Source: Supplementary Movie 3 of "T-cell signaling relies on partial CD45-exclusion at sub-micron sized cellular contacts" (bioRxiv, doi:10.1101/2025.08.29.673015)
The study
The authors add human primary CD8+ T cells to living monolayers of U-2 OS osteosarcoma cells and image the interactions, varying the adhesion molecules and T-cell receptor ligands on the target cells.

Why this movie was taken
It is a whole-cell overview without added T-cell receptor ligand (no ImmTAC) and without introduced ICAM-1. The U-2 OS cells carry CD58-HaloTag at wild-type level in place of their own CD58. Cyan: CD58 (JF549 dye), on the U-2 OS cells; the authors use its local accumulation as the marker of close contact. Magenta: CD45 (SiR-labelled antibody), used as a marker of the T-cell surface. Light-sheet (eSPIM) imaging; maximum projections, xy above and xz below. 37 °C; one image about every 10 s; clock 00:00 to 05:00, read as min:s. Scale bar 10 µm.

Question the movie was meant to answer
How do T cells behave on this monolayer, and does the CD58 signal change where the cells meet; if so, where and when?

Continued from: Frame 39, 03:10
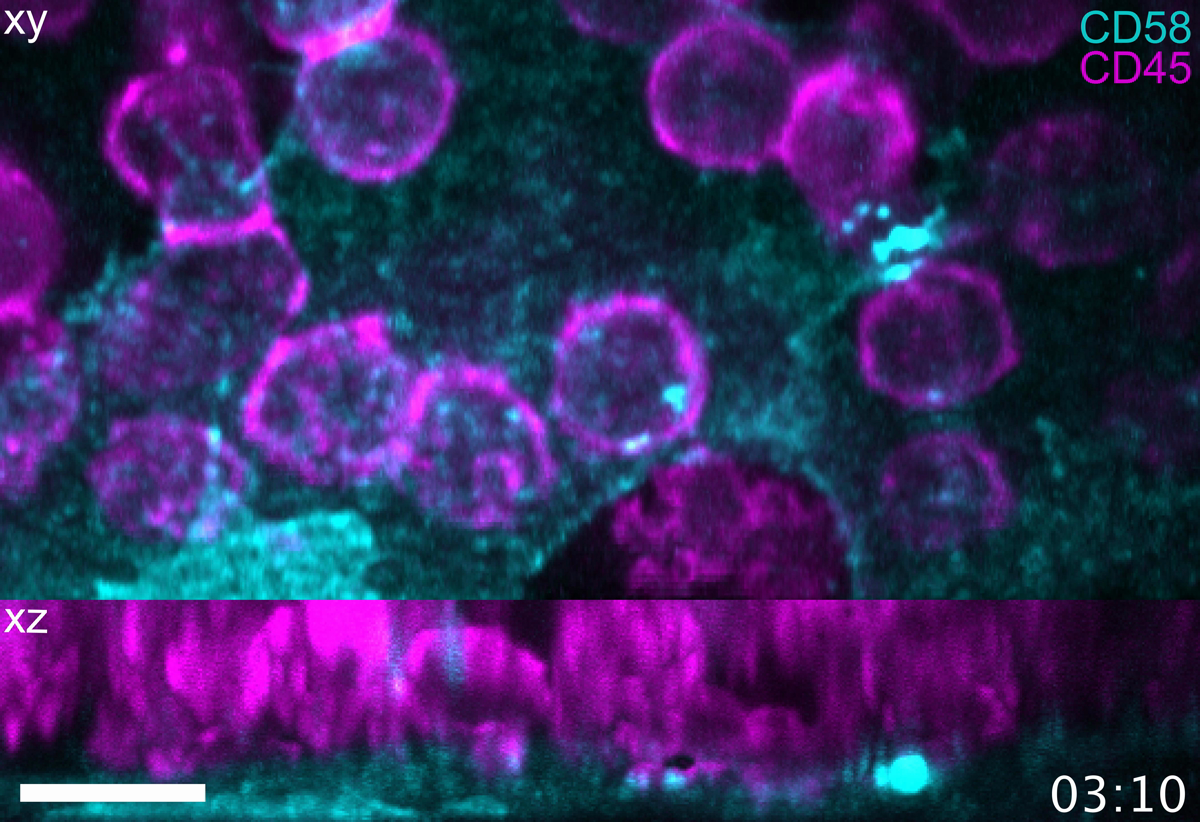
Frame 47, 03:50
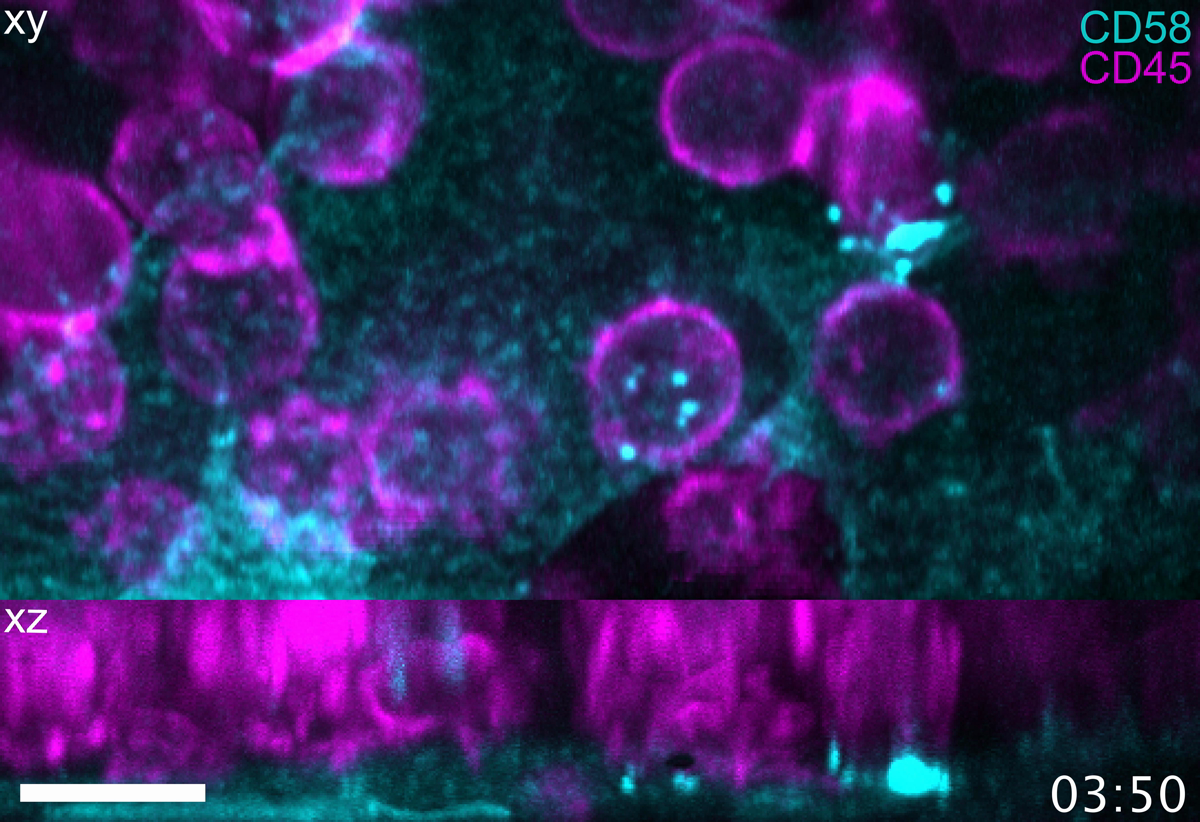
The second T cell's close contact has lasted and broken into discrete puncta, while the first T cell comes back to its own cluster. Beside the bare gap, the two CD58 patches resolve by 03:30 into four or five compact spots at the top of the U-2 OS layer. The brightest pair shifts less than 1 µm through 03:50 as the body slides about 2 µm over it, so some CD2–CD58 microcontacts probably stay engaged while the cortex moves; the fainter spots shift more.

The first cell's taper shortens and broadens until its body abuts the cluster, perhaps by contracting against its dim CD45 foot, which still covers the bar into which its main patches merge. Separate puncta flank the bar. One rises above the layer in side view, possibly U-2 OS membrane being pulled up. The adjoining cell slides about 3 µm farther on the same general course without dragging the cluster.

A T cell without puncta on the sparse side shrinks from view by about 03:30, probably lifting or sliding out of the imaged volume. On the crowded side, T cells show knobbly undersides, probably microvilli, as they slide beside the reshaping U-2 OS ruffle, still without puncta.

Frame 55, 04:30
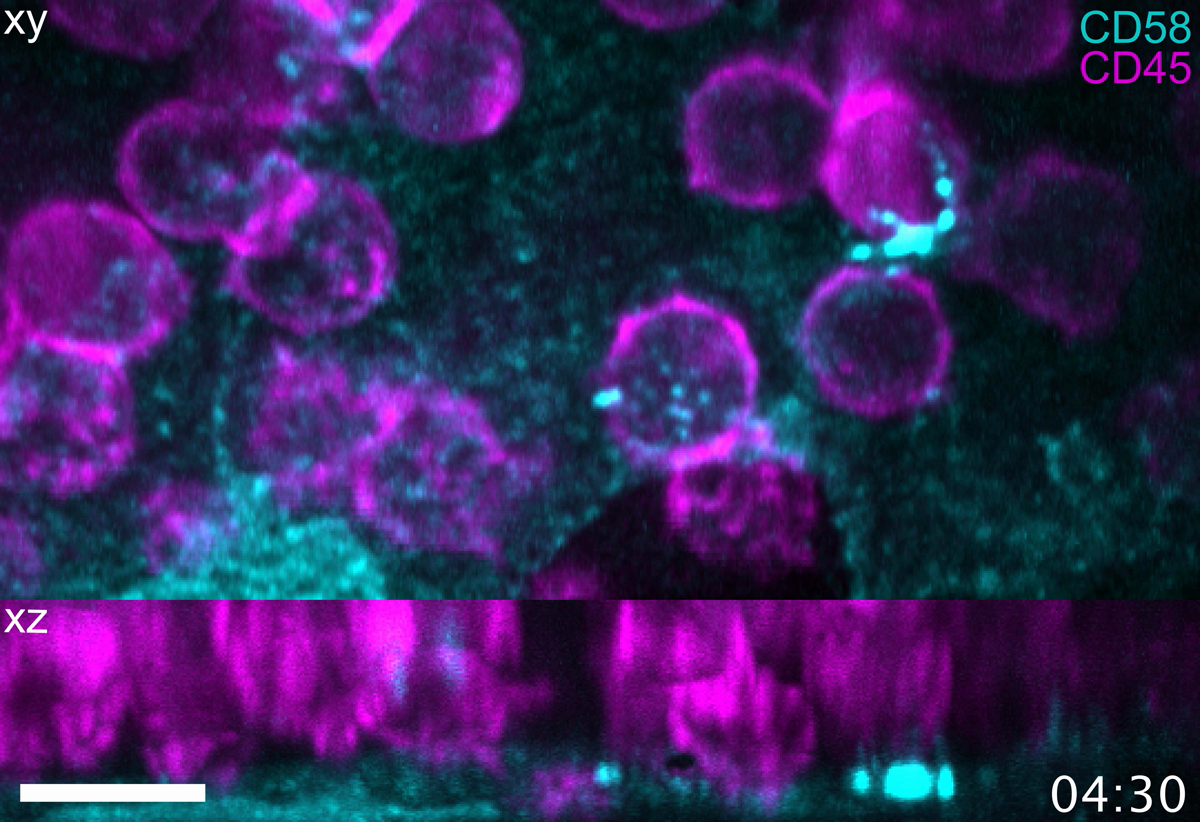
The first T cell is widening its close contact and riding back over it, while the second is reorganising its own. The first cell's puncta string into an arc by 04:10, flanking the persistent bar and running up one side. By 04:30 its body is rounder and lies partly over the arc. The punctum raised in side view has settled to the top of the U-2 OS layer, as expected if pulling had lifted the membrane and tension has eased. The cluster evidently allows excursions and return.

Beneath the second cell, a CD58 patch enlarges at one edge by 04:20–04:30 as the body shifts slightly away, while a spot at the lower edge dims sharply and the inner spots become finer and dimmer. CD2–CD58 microcontacts probably exchange CD58 or turn over singly, some growing as others weaken, so the contact is a changing set of spots rather than a fixed one.

On the crowded side, a T cell's point faces a thin U-2 OS process at 04:10; the cell then rounds and slides away as the process fades. This may be a brief attachment releasing, or a ruffle retracting independently.

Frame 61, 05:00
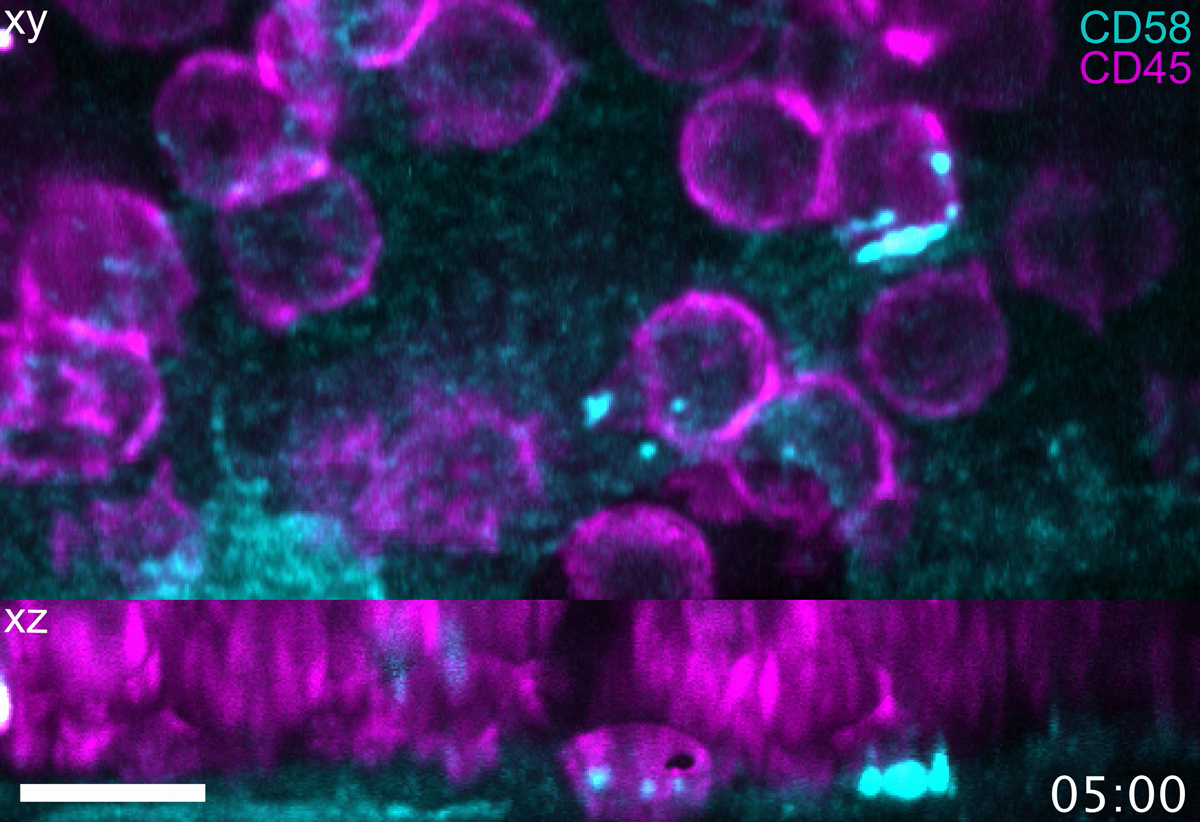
The second T cell is pulling its body off its close contact while a foot stays behind, repeating what the first cell did earlier. The lower-edge CD58 spot that had dimmed brightens again in the same place at 04:40. By 05:00 the body has shifted 1–2 µm and contracted, leaving that spot and the enlarged patch outside its bright rim, while the inner spots dwindle to about one. A broad, dim CD45 lobe tapers from the body to the patch and covers it, but does not reach the separate spot. The lobe probably keeps CD58 trapped through CD2, while less loaded microcontacts let go; the spot may be held by a process too fine to see, or be dispersing slowly.

The first cell's bar holds its place as the body flattens against it; its side puncta brighten, then condense into one large spot, probably by merging.

A T cell climbs from the bare gap onto the U-2 OS margin, over diffuse CD58 already there, and another settles into the gap at the monolayer's depth.

Over five minutes, then, CD58 gathers durably under only two of these T cells, as peripheral puncta, while most keep sliding. Close contact is possible without added ligand or introduced ICAM-1, but here it neither spreads broadly nor stops the cell bodies from moving.

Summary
T cells probe target cells with thin protrusions. Where the membranes come close enough, CD2 on the T cell can bind CD58 on the U-2 OS cell and trap it, so diffuse CD58 becomes bright puncta. Over five minutes, most T cells kept sliding over a nearly stationary monolayer, often together with their neighbours, forming no lasting puncta.

One T cell gathered CD58 spots from 00:30–00:40, had five or six by 00:50, and about a dozen by 02:00. Its body then moved off while the cluster stayed within about 2 µm of its place, still covered by a broad, dim CD45 foot. The cell drew out a taper toward the cluster by 03:10, returned by 03:50, and partly covered it at 04:30. Meanwhile the puncta coarsened into a bar, probably by merging.

A second T cell built patches by 03:10 that became four or five spots by 03:50; by 05:00 its body had pulled away from the largest patch, which a similar foot still covered. Such feet probably tether these cells without stopping the body. A third cell's spot, at 01:20, faded by 01:30.

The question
Most T cells stay rounded, jostle and slide. CD58 does change, but durably under only two of them: as discrete puncta at the top of the U-2 OS layer, from 00:40 under one cell and from about 03:00 under the other. These puncta often end up at or outside the rim of the cell body rather than spreading beneath it.

The movie answers where and when clearly (01:00, 02:00, 03:50 and 05:00), but the wider question only partly. The study's companion recording on ICAM-1-bearing U-2 OS cells shows about 50–70 bright puncta per field from 02:00, spread under many T cells, against 8–14 here; one field of each cannot set the size of that difference. This movie cannot show what added receptor ligand would change, or that CD2 causes the clustering. Flow and neighbour jostling probably contribute to the sliding, and whole-cell projections cannot show whether CD45 is excluded.

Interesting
1. *CD58 stays concentrated under a dim foot after the T-cell body moves away.* A broad lobe of T-cell CD45 covers both clusters (02:30 and 05:00), so CD2 there may keep CD58 trapped. That the foot remains is clear; whether its low CD45 means exclusion or only thin membrane is not. Label CD2 and a neutral T-cell membrane dye at higher resolution, then add CD2-blocking antibody to see whether clusters disperse and feet release.

2. *Separate puncta become a bar.* From 02:00 to 05:00, microcontacts may merge as T-cell actin pulls protrusions together, or U-2 OS membrane may fold. Coarsening is clear; merging is moderately likely. Track single CD58 molecules alongside a U-2 OS membrane dye, and inhibit actin or myosin in the T cells alone before adding them.

3. *Only two T cells engage durably on the same monolayer.* They may carry more CD2, be in a different activation state, or have met a favourable patch of target membrane. The difference is clear, but two cells cannot identify a cause. Sort T cells by CD2 level and memory markers, then compare how often puncta form across many fields.

